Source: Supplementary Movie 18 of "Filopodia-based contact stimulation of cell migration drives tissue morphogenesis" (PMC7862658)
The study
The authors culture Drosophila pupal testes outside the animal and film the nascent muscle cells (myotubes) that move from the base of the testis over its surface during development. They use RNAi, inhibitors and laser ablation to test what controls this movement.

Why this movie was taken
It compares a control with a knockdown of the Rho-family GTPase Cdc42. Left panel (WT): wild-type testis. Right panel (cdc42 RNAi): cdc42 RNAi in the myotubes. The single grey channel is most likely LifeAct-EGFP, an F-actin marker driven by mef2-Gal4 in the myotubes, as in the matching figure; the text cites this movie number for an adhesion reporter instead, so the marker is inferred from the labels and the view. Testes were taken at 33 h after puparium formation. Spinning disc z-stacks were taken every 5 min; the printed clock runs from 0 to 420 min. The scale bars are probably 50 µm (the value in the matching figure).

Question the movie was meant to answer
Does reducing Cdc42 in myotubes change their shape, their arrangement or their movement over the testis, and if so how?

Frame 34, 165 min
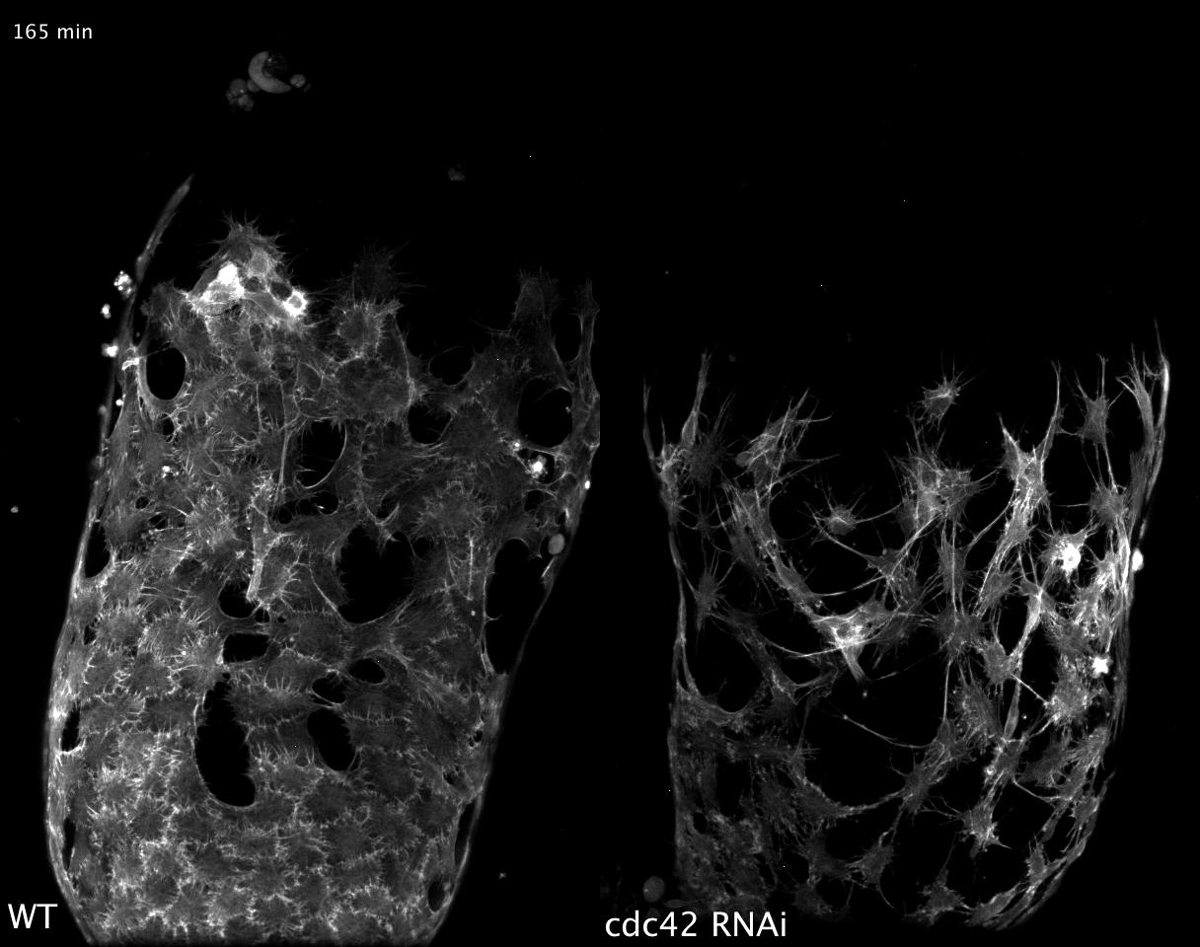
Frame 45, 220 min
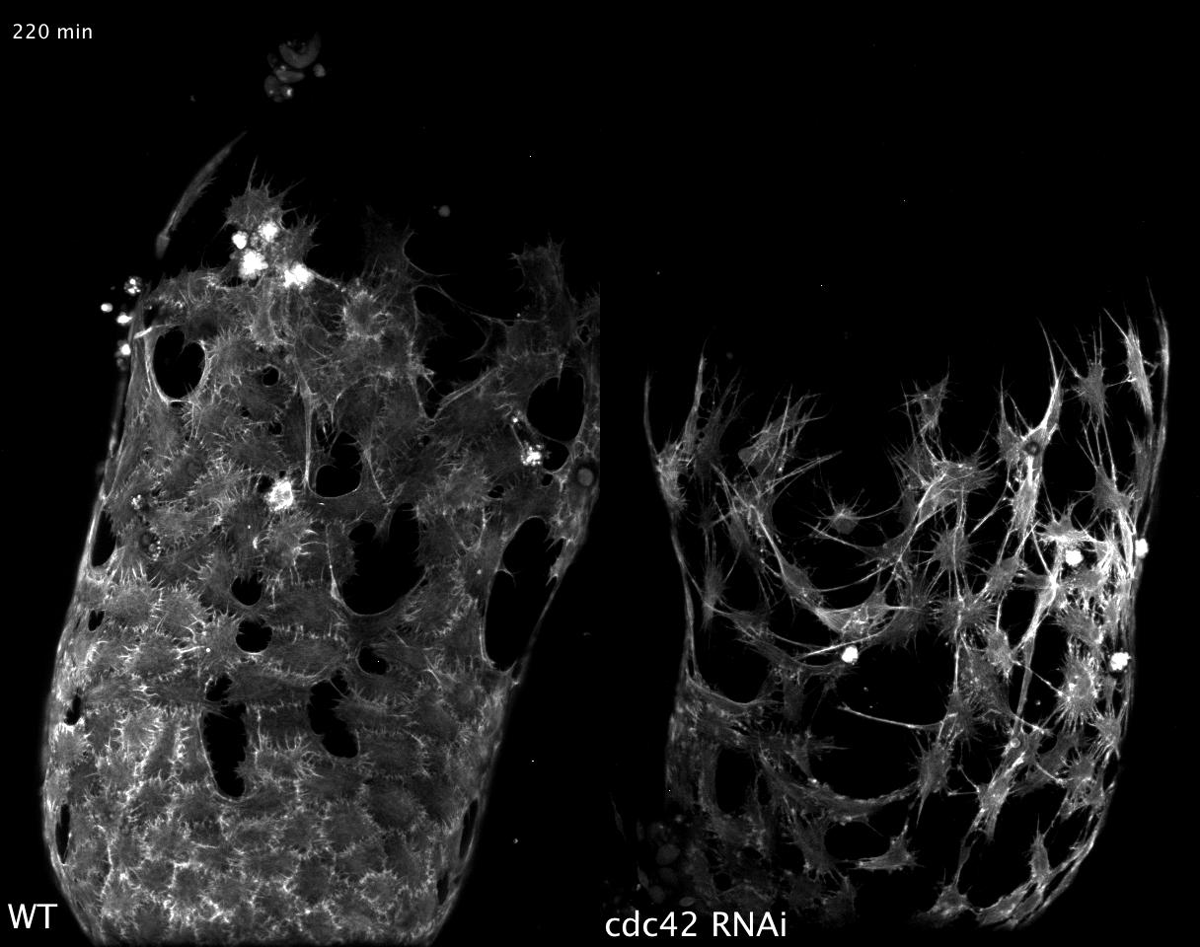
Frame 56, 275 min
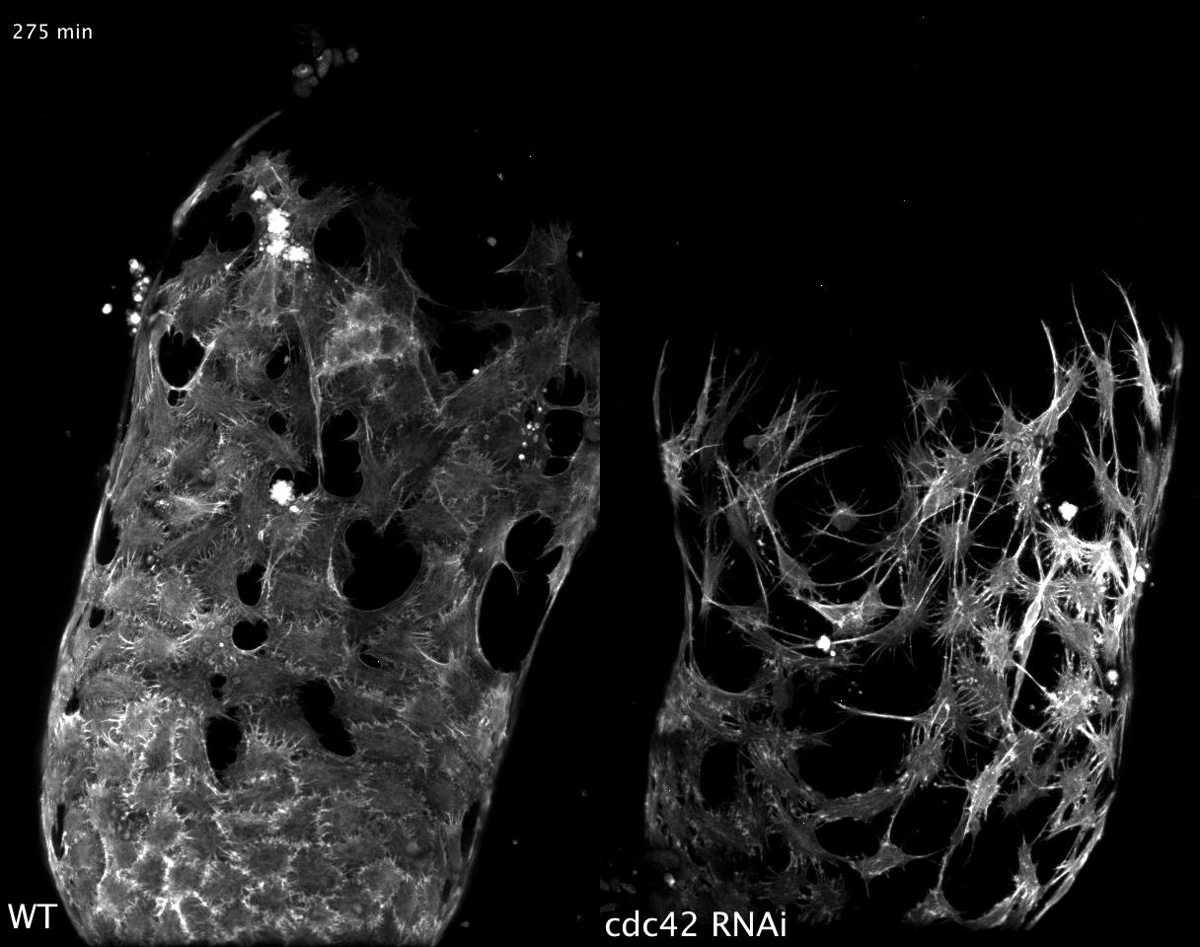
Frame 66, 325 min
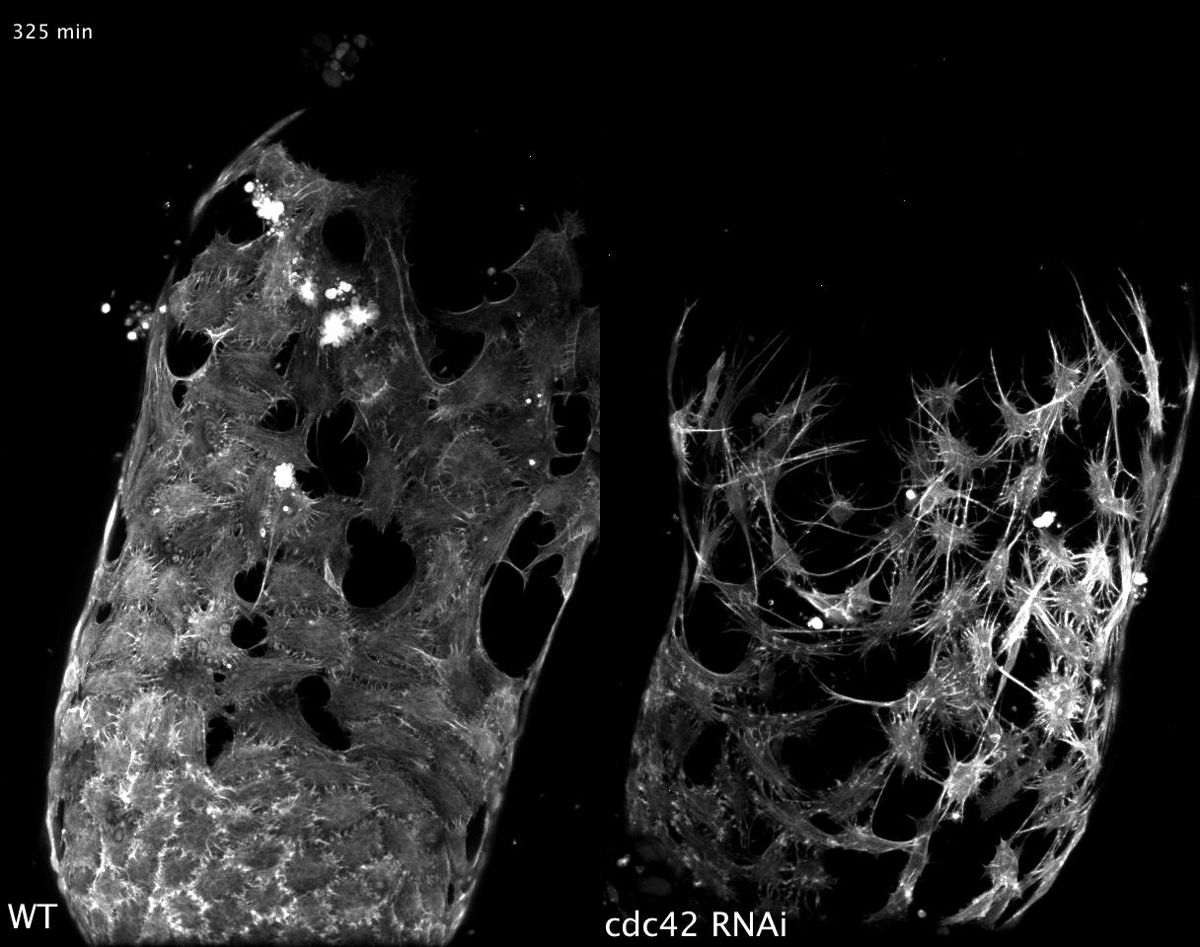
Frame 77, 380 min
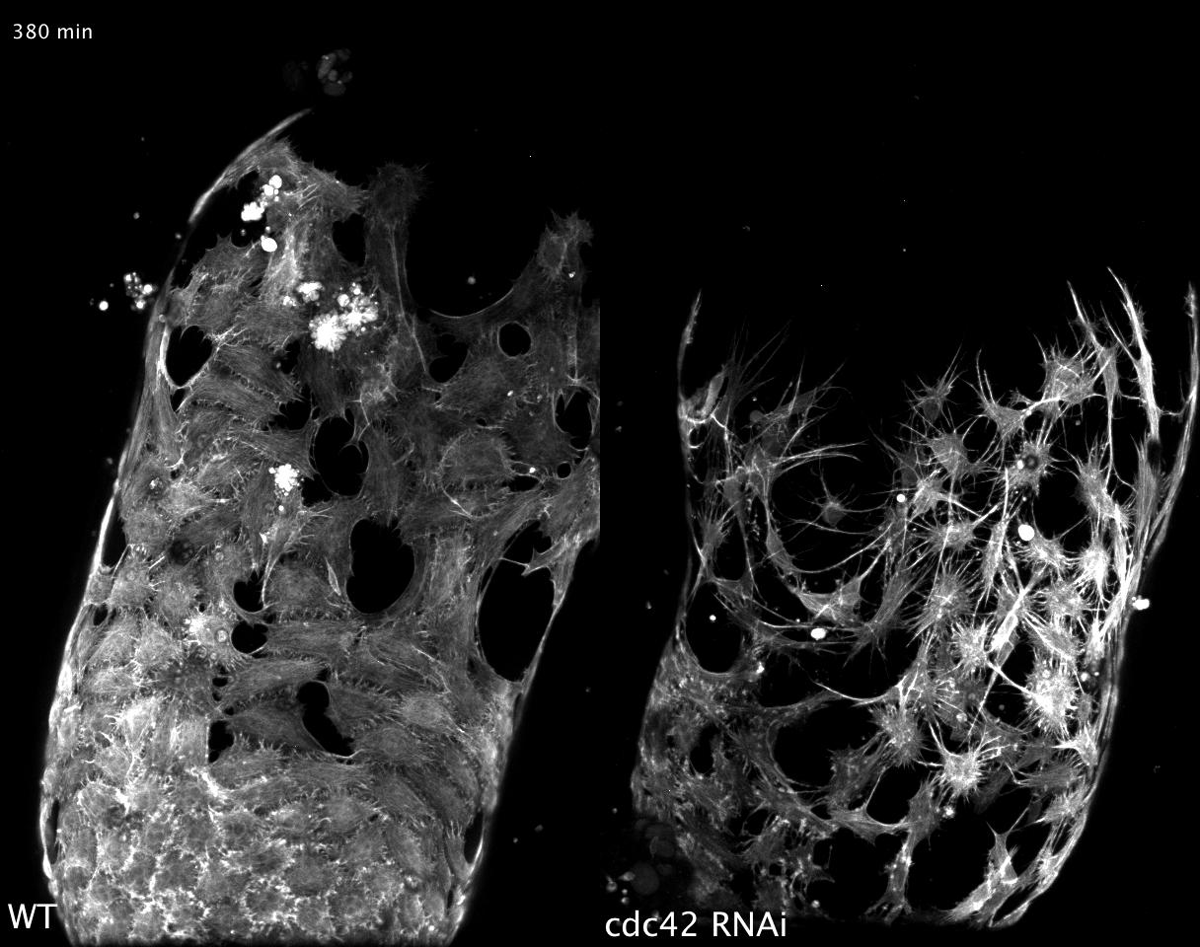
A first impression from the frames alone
Change from spiky honeycomb to transverse fibres seems to spread from mid-sheet toward the base, behind a sharp border. Around 165 min most of the dense sheet still shows spiky, F-actin-rich borders. By about 220 min this pattern is confined to the basal part, and by 325-420 min it occupies a smaller basal zone next to cells elongated across the testis with parallel F-actin. The earlier summary noted both cell states but not a moving border. Inference: myotubes may switch from migratory to muscle-like in order of arrival, so the oldest or most stretched cells change first. Packing of late-arriving cells at the base could create the same border.

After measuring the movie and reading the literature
Muscle-like fibres appear patchily; base lags, spread unproven
In one cultured fly testis, muscle precursor cells that had almost stopped moving swapped spiky edges for aligned actin fibres on one side, while the crowded base stayed spiky, but patch-by-patch timing does not show the change travelling toward the base.

The claim that a spiky-to-fibrous change travels baseward needs axial order in switching time, in cells that are not being carried, and repetition. The second condition holds; the first and third are not met.

Order: among flow-tracked patches on the right half, position did not predict switch time (rho -0.32, p 0.23, n=16; for y>=690, rho 0.23, p 0.56, n=9). Repetition: 0 of 3 informative wild-type panels from other movies show a baseward spread. A reporter of muscle differentiation and a basal cut cannot be tested here.

What is seen is a change of texture in place. Nascent myotubes in a right-side belt go from compact and filopodia-edged to elongated with parallel actin, while the base remains spiky. Counting patches, 16 of 37 on the right and 4 of 41 on the left gained fibre order; at the right base 0 of 8 did. Tissue in this region moved no more than about 8 pixels axially after 275 min, so the late change is not compact cells being swept past a line.

The apparent front comes from weaker measures. Spikiness relative to brightness falls later toward the base (a check, rho 0.34, n=77), but brightness rises there and the absolute fine signal does not fall. A contrast-independent tail measure is only roughly ordered. Mean fibre alignment by row rises at 730, then 770, then 810 px, yet rows 610 and 690, nearer mid-sheet, rise later than 730. With nine usable patches I cannot exclude a short local advance, but I withdraw my earlier estimate of its speed and extent.

In an older wild-type testis, alignment appears in the lower and middle field first and later toward the tip. In Movie 2, mid-sheet and near-base cells change at about the same time by eye. Arrival order is therefore not supported as the timer. Stretch, density and signalling are all untested.

The source reports elongation and perpendicular actin bundles after migration, and Fig. 1g shows transverse cells with compact basal cells. Fig. 2e', arp3 RNAi, also acquires transverse fibres during filming. Figs 6 and 7 and Supplementary Figs 1-2 do not analyse order. An earlier paper reports basal elongation at 44 h. What remains new is small: in this one testis the extreme base lagged the belt above it. I judge this ordinary, patchy muscle maturation, with the travelling border unproven.

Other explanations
(1) A true baseward front: row means at y 730-810 and the tail measure lean that way, but patch timing does not (rho 0.23, p 0.56, n=9), rows 610 and 690 rise late, and 0 of 3 other panels show it. The test is underpowered, so this is unproven and not excluded: about 10%. (2) Brightness or haze removing spike contrast: explains much of the raw spikiness trend; it does not explain elongated cell shapes or the right-side gain in unit-gradient coherence. About 10% as the main cause. (3) Packing or flow carrying compact cells to a fixed border: disfavoured after 275 min (8 px or less), possible before, when rows drift about 20 px tipward. About 10%. (4) Order of arrival (first reader): would need tip cells first or an axial order; no axial order in patch timing, and Movie 1 middle runs toward the tip. Not supported.

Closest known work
PMC7862658 (source, opened): same conversion to transverse actin-bundled ring muscle; no spatial order given. PMC5769643 (opened, keyword passages) is nearest on order: at 44 h APF basal myotubes 'already started to elongate and to build a sheath', with Cad-N barely detected near the tip, so position-dependent timing is known from fixed tissue. What is left: in one live testis the densest base lags a belt above it, opposite in local direction, n=1. PMC4725342 (opened, keyword passages): myotubes do not yet surround the testis at 40-48 h APF; no order. PMC11898445 (not opened, search abstract only): miR-276a and heartless in the same migration.

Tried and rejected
Fixed-position CV/spikiness kymographs: ordered, but normalised by a brightness that rises. Lagrangian spike-fit slope 0.27 min/px: about half of patches fit; same confound. Horizontal-fibre index: noisy, dominated by local cell axes. Row-mean coherence: suggested a front over y 730-810, but was not confirmed by patch timing, so the speed and distance I first estimated are withdrawn. Tail measure in Movie 1 middle: no clear ordering. Not possible here: differentiation reporter, basal laser cut, other full-length 2D controls that include the base (movie limit reached).

